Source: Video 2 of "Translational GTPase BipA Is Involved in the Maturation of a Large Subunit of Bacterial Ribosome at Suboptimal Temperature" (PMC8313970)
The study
BipA is a GTPase that binds the bacterial ribosome. The authors delete the bipA gene in E. coli K12 BW25113, add it back on a plasmid or combine the deletion with loss of another gene, rluC, and compare growth, motility, ribosomes and protein levels, mainly below the optimal temperature.

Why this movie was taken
Motility was first tested by the spread of bacteria in soft agar, but spread there can also reflect growth. The authors therefore filmed cells in liquid with an inverted microscope. This movie should show the bipA deletion strain; three companion movies show wild type, deletion plus plasmid-borne bipA, and the rluC bipA double deletion. Overnight culture was diluted to OD600 = 0.1, 100 µl per well. Single greyscale panel; no fluorescent marker is described. Frame interval, scale and filming temperature are not given. About 21 of the 146 frames are distinct, so many are repeats.

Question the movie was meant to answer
Do cells of this strain swim in liquid medium or not?

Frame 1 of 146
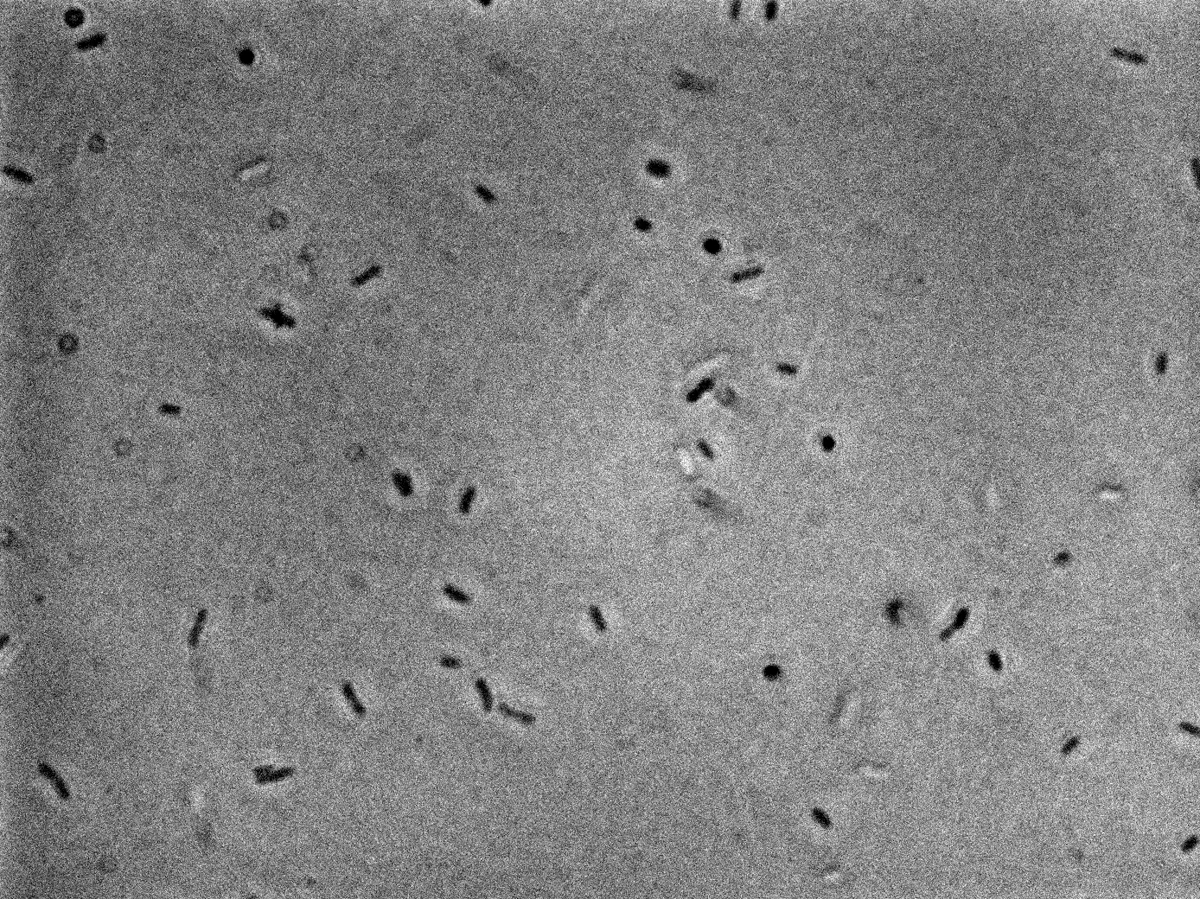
These are E. coli rods, presumably lacking BipA, suspended in liquid. A motile E. coli cell carries several flagella, each turned by a membrane motor powered by proton flow. Turning counterclockwise, the filaments bundle and push the cell forward in a run; when motors reverse, the bundle loosens and the cell tumbles to a new heading. Building flagella takes dozens of proteins made in sequence, including thousands of flagellin copies per filament, so motility depends on translation. BipA binds the ribosome, and in other work its loss impairs large-subunit assembly and growth in the cold (PMC6962249). The experiment asks whether cells without it still swim, separately from how fast they multiply.

The culture is sparse, mostly single short rods with no long filaments, so division has kept pace with elongation. A few cells are paired or touching, either late in division or simply overlapping. Some rods lie flat and sharp, others look round, probably because they stand end-on, and a few pale rods sit above or below focus, so cells occupy several depths. The small rings, a very dark dot in one corner and several faint smudges are not cells: they recur at the same places in the films of the other strains, so they belong to the optics. Flagella are too thin to resolve here, and one frame cannot separate swimming from Brownian jiggling, drift or attachment to the glass. Sustained, independently directed displacement would indicate swimming.

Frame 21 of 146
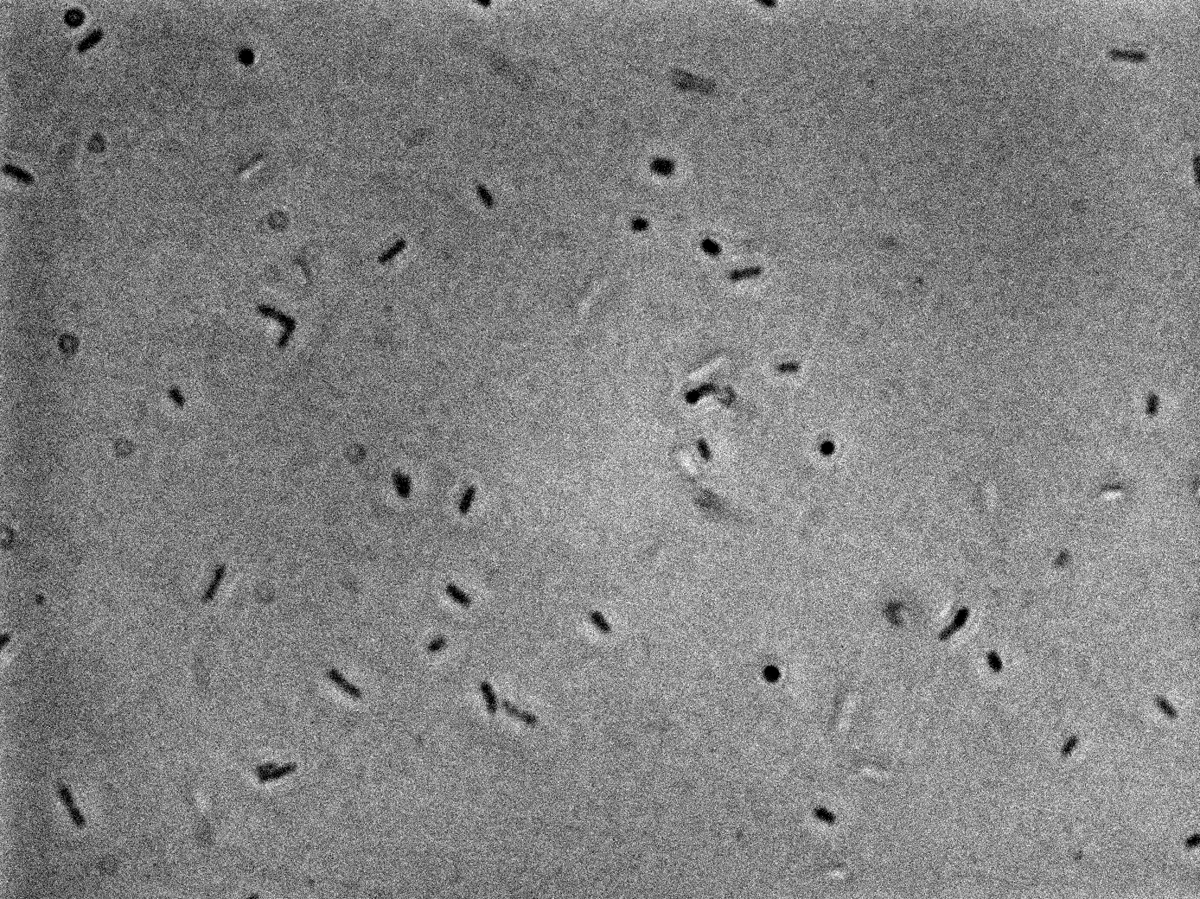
The population now splits into cells that travel and cells that barely move. Several rods advance in nearly equal steps along their long axes: a rod left of the upper centre and a long rod on the left each cover about one body length, both heading up and right. A short rod near the right edge heads the opposite way and covers nearly two of its lengths, and another moves in from that edge. A long rod near the lower left also slides along its axis, by a little over half a body length, down and right. Their persistence is unlike pure Brownian motion, their differing headings argue against one uniform flow, and travel along the body axis is what a flagellar bundle at one end would give, so swimming is plausible. Local currents remain possible, and without a frame interval I cannot give a speed or say whether it is impaired.

Other short rods mainly turn with little net travel, as thermal rotation or weak, uncoordinated propulsion would allow. Most cells hold position, probably because they adhere to the glass, so their stillness does not show that they lack motors. One overlapping pair opens into a V as one rod swings into the focal plane while its partner stays nearly fixed, suggesting contact at one end.

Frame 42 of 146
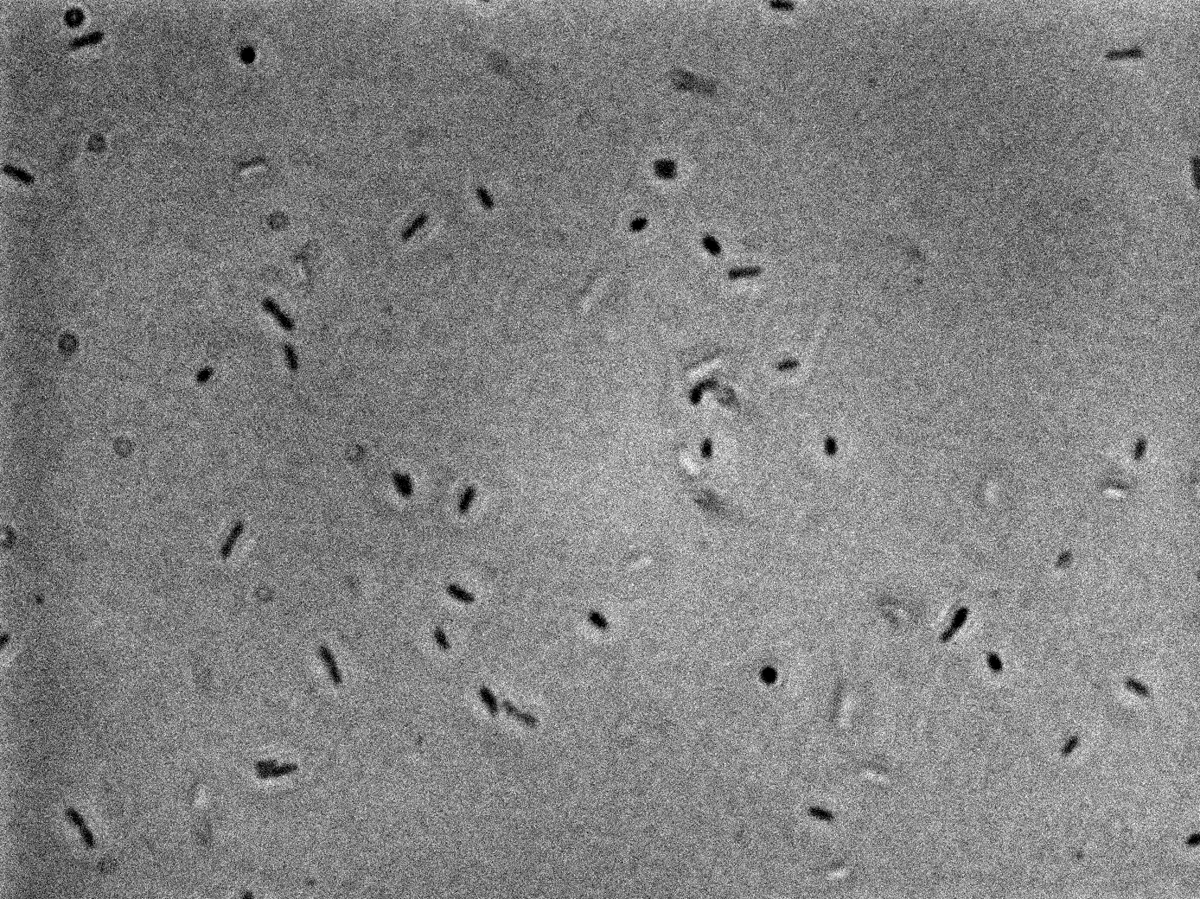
Several rods keep travelling persistently, which strengthens the case that some cells of this strain swim. On the left, a long rod glides about one body length along its own axis in nearly equal steps, and the rod nearer the top continues on its heading. Nearby, one long rod moves at an angle to them and another heads almost the opposite way, while the two movers near the right edge keep going. Crossing headings among neighbours are hard to explain by a single current, so flagellar motors are the likelier drive. No abrupt run-and-tumble turn is evident.

A short rod on the left turns its body while advancing, perhaps from wobble caused by counter-rotation against a flagellar bundle, though drift plus thermal rotation would look similar. Many cells still only pivot or tilt, probably tethered or weakly propelled.

The V-shaped pair comes fully apart and the shorter cell moves away, so the contact I suggested was temporary; overlap or a late separation of daughters remains possible.

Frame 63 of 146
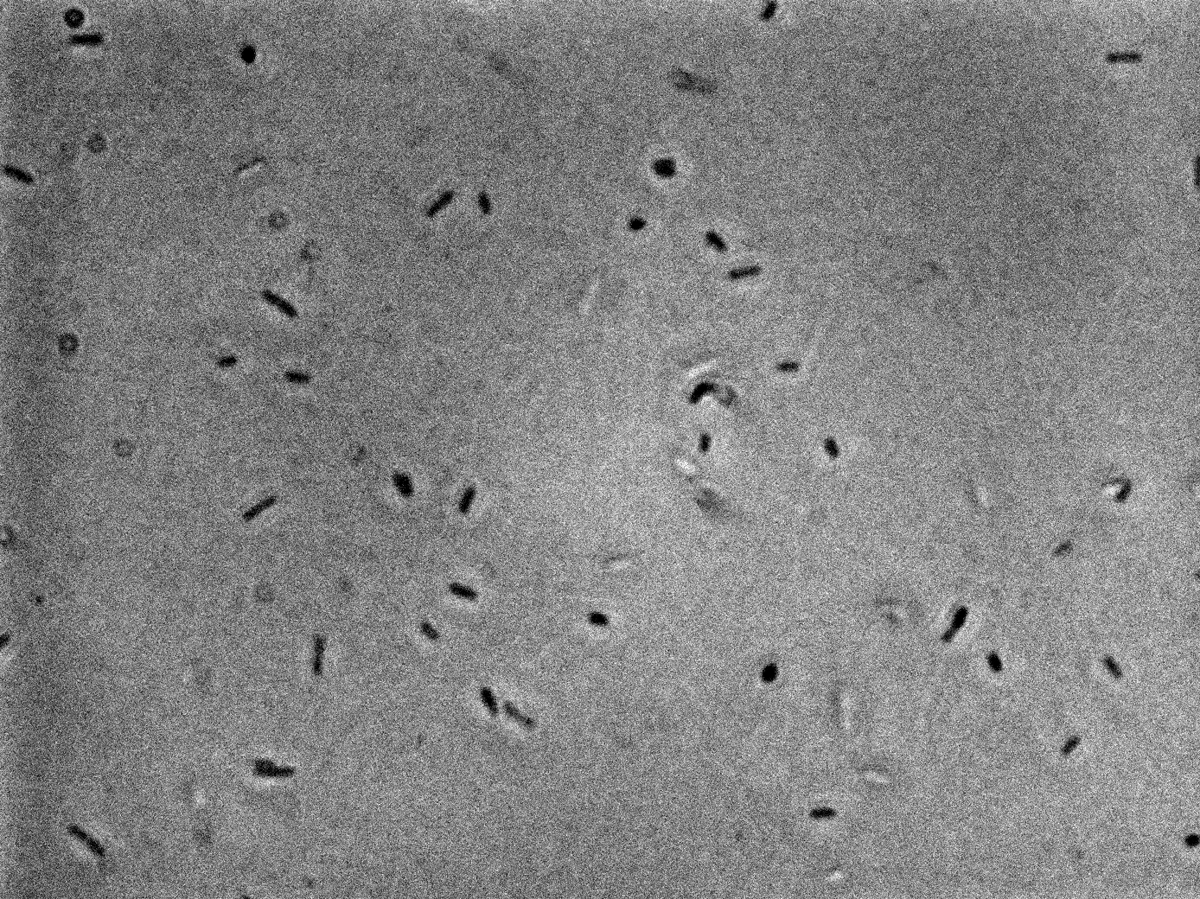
Some cells of this strain keep travelling, and several now also wobble or curve, as rods driven by flagella can. Near the right edge, one rod moves up and left along its axis while its neighbour heads down and left until it overlaps a defocused cell. They approach each other from opposite sides, which again argues against a single current.

On the left, two long rods and a short one advance up and right by roughly a body length. Their similar headings leave room for local drift, although both long rods stay aligned with their paths and the lower one curves gradually. Another short rod among them moves down and right instead, swinging through nearly a right angle and then partly back. Such rocking could come from an imperfect flagellar bundle, but thermal rotation is possible.

The long rod that had been moving past this one now slows and turns, and the lower-left long rod, which had been sliding down and right along its axis, also comes almost to a halt. Reduced thrust or contact with the glass could explain both; neither is a clear tumble. Most other cells remain nearly in place, probably attached to the glass.

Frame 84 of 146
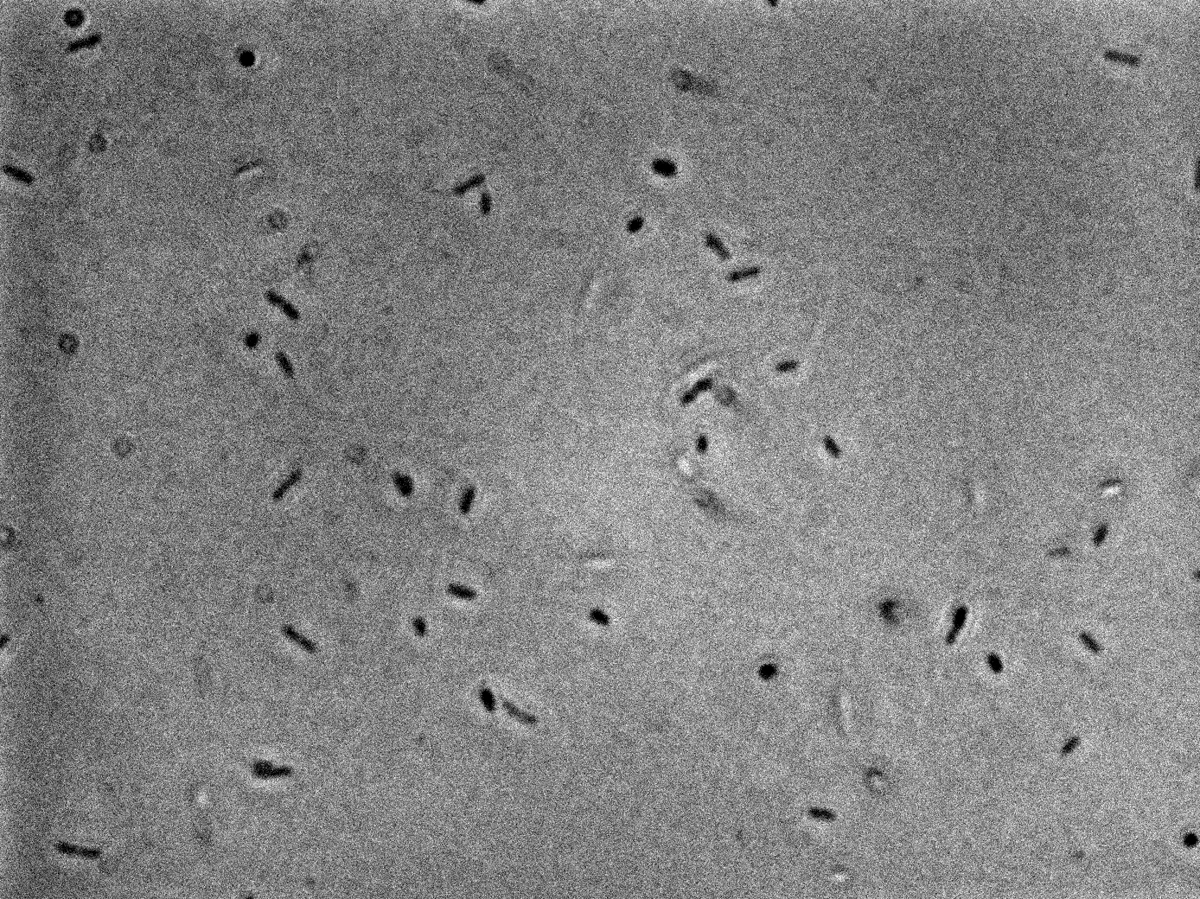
Some cells keep travelling, but their motion is not all equally good evidence for swimming. On the left, the two long rods and the short one behind them move up and right by almost the same distance in the same direction, although the short cell is turning over as it goes. That match alone would allow a shared drift. Yet the short rod lying close to that turning cell goes the other way sideways, up and left, and a short cell ahead of the upper long rod stays put, so a drift carrying everything here is unlikely; both long rods also lie close to their paths.

Other cells have headings of their own. A lower long rod swings from upright to diagonal while moving up and left, and the two movers near the right edge keep separate courses, one emerging from its overlap downward and the other advancing along its axis. Flagellar thrust is the likelier cause there.

The short rod that had moved down and right now backs up while rotating, which fits Brownian motion or weak thrust better than a sustained run. The lower-left long rod has almost stopped and swings from diagonal to nearly flat. Several other cells only pivot, so much of the population gains little distance.

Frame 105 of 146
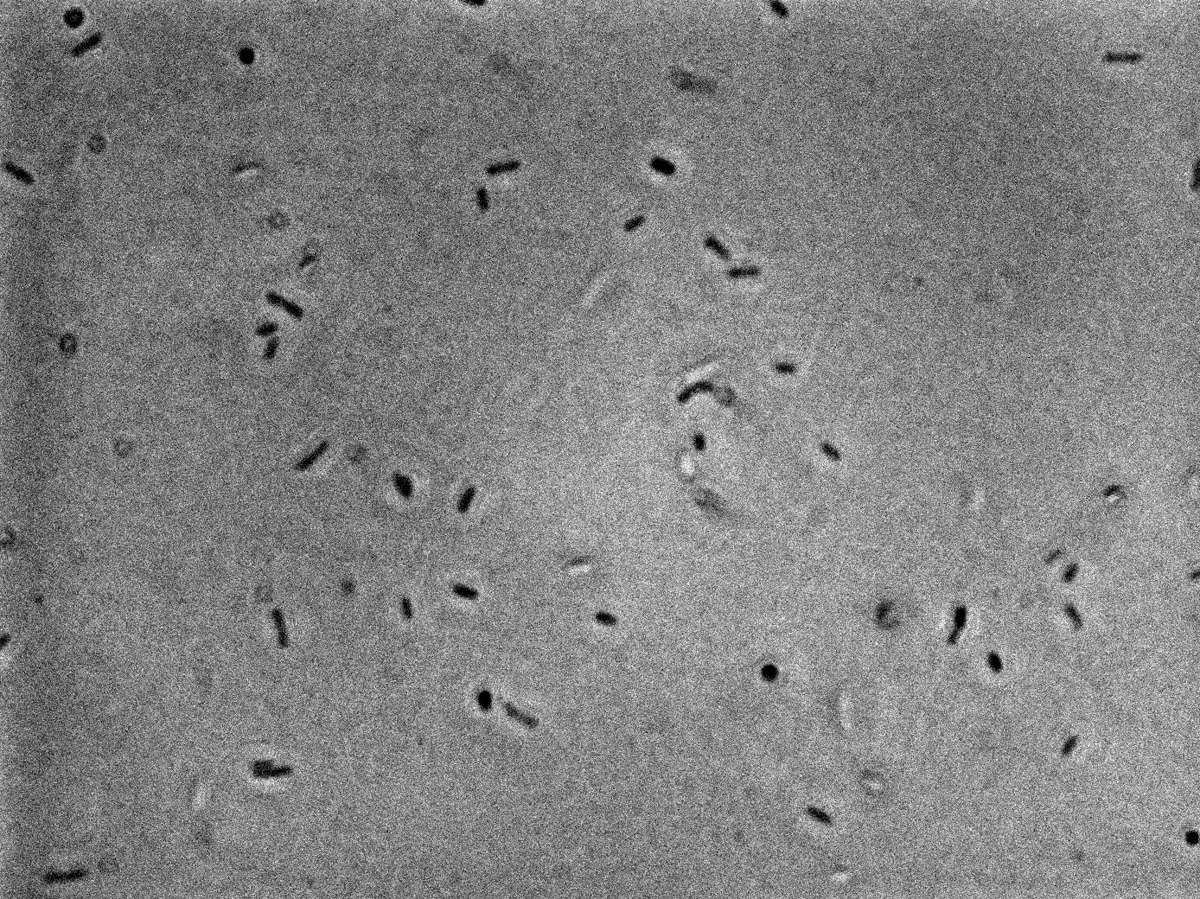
Several rods still swim, and the case for propulsion over drift is stronger. The two long rods on the left, which recently moved in parallel, now diverge: the upper one goes about a body length, bending its course toward the right, while the lower one keeps climbing along its axis, its last step the longest. A short rod beside the upper one hardly shifts, though it could be stuck to the glass.

The clearest event is at the lower left. The long rod that had nearly stopped and pivoted sets off again, now with the end that used to trail in front, and slides away down and left. A pause, a turn of the body and departure pole-first the other way is what a break in the flagellar bundle followed by re-bundling at the other end would produce, although the flagella cannot be seen and release from the glass could also contribute.

Near the right edge, one rod runs steadily down and left for about two body lengths as its neighbour advances up and left, so the pair converges. Flagellar thrust explains these opposed courses better than one current does.

The lower long rod on the left keeps moving leftward while swinging back toward upright. A nearby short rod turns repeatedly as it shifts, consistent with weak thrust or thermal motion. Two short rods gather beneath a nearly stationary long one, possibly by chance. Most other cells gain little distance.

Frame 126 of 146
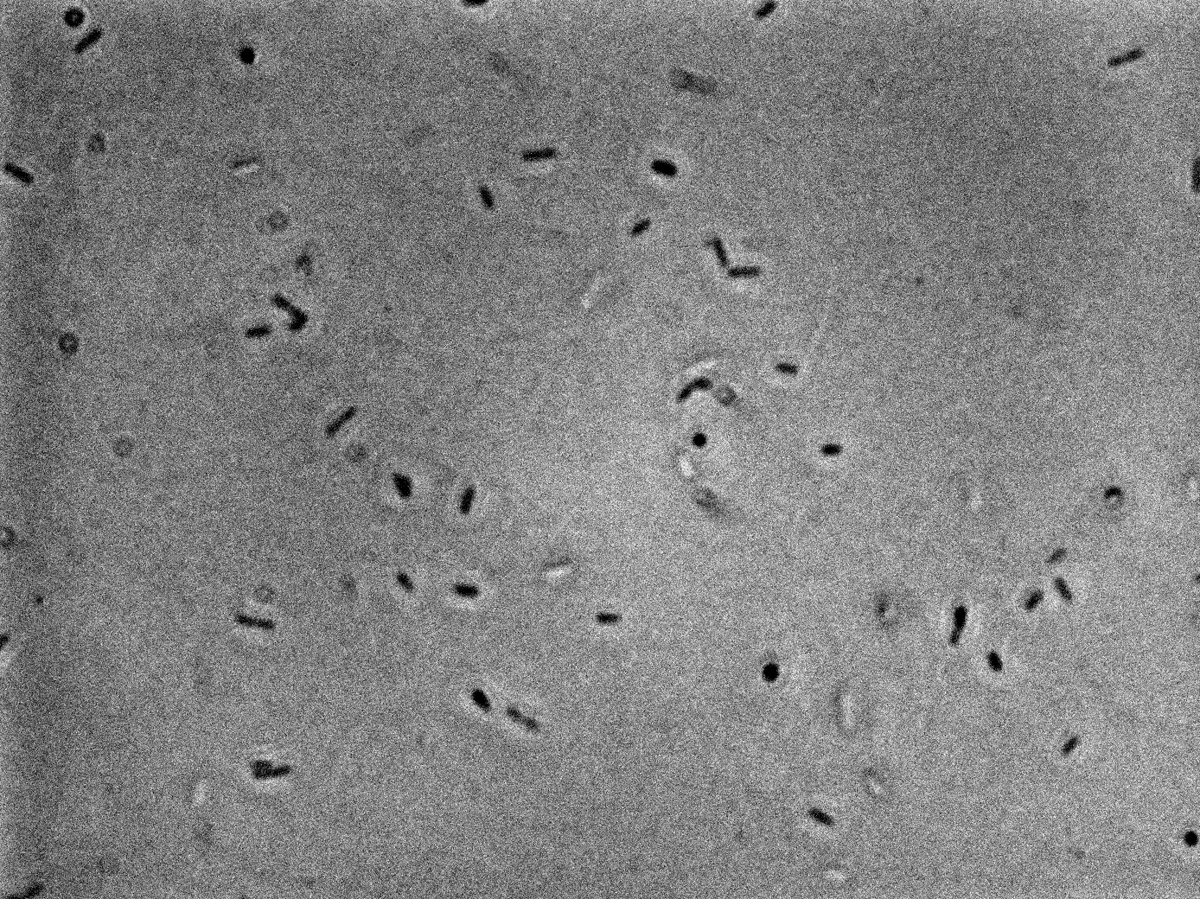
Some rods keep travelling independently, so flagellar swimming remains the best reading for this minority. Near the right edge, the two converging rods pass almost side by side and separate again, one continuing down and left, the other up and left. Neither sticks to the other, and such opposed paths over so short a distance are hard to blame on one current. On the left, the two long rods again cover about a body length along their axes in fairly even steps, with no clear tumble.

The long rod at the lower left continues its new course along its axis and largely leaves the field. It has gone from run to pause to run, so a cell that only pivots for a while is not necessarily immotile.

Of the two short rods beneath the stationary long one, one moves off to the side. The other, which had wobbled all the way across from the left, comes up against the long cell and ends at its lower tip, forming a V with it. Because that short cell arrived from elsewhere, this is a new contact between two cells, or an overlap, and not an unfinished division.

The lower long rod swings from upright to nearly flat while edging left; weak thrust, drift or thermal rotation could do this. Most other cells stay put or merely rotate.

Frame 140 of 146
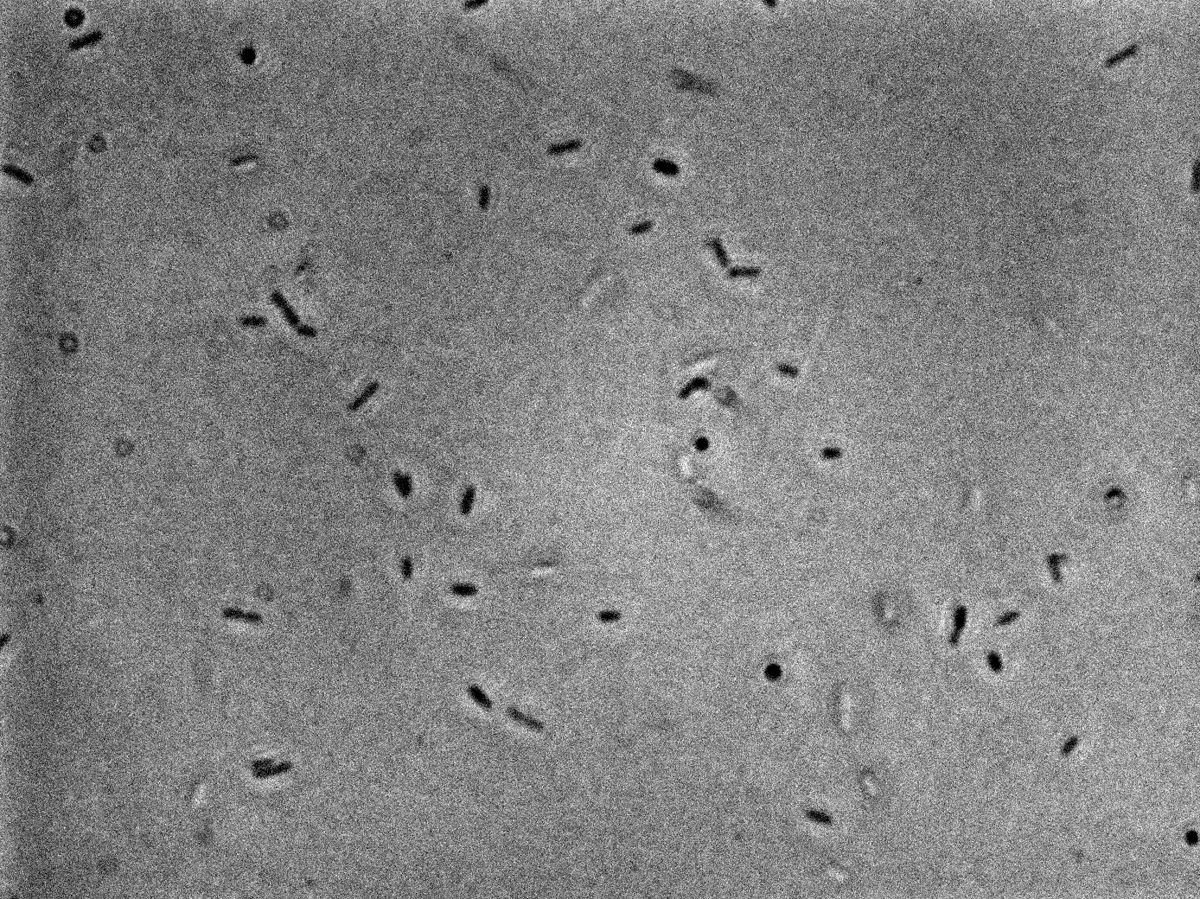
The same minority of rods keeps travelling, so swimming remains the best answer for some cells of this strain. The two long rods on the left each advance about two-thirds to four-fifths of a body length in even steps, one mostly sideways across the field, the other obliquely upward along its axis. Near the right edge, one rod continues down and left while its former neighbour turns more upright and climbs until it overlaps a smaller cell. The lower-left traveller has now left the field entirely.

At the stationary long rod, the short newcomer stays against that cell's end and swings through a wide arc, like a hinge. The contact outlasts a passing overlap, so adhesion between the two cells, or of the short one to the glass at that spot, is likely. The other short rod turns upright, then flat again with little net travel, as thermal rotation would allow.

Most cells still gain little distance. Whether loss of BipA reduces swimming has to be judged against wild type.

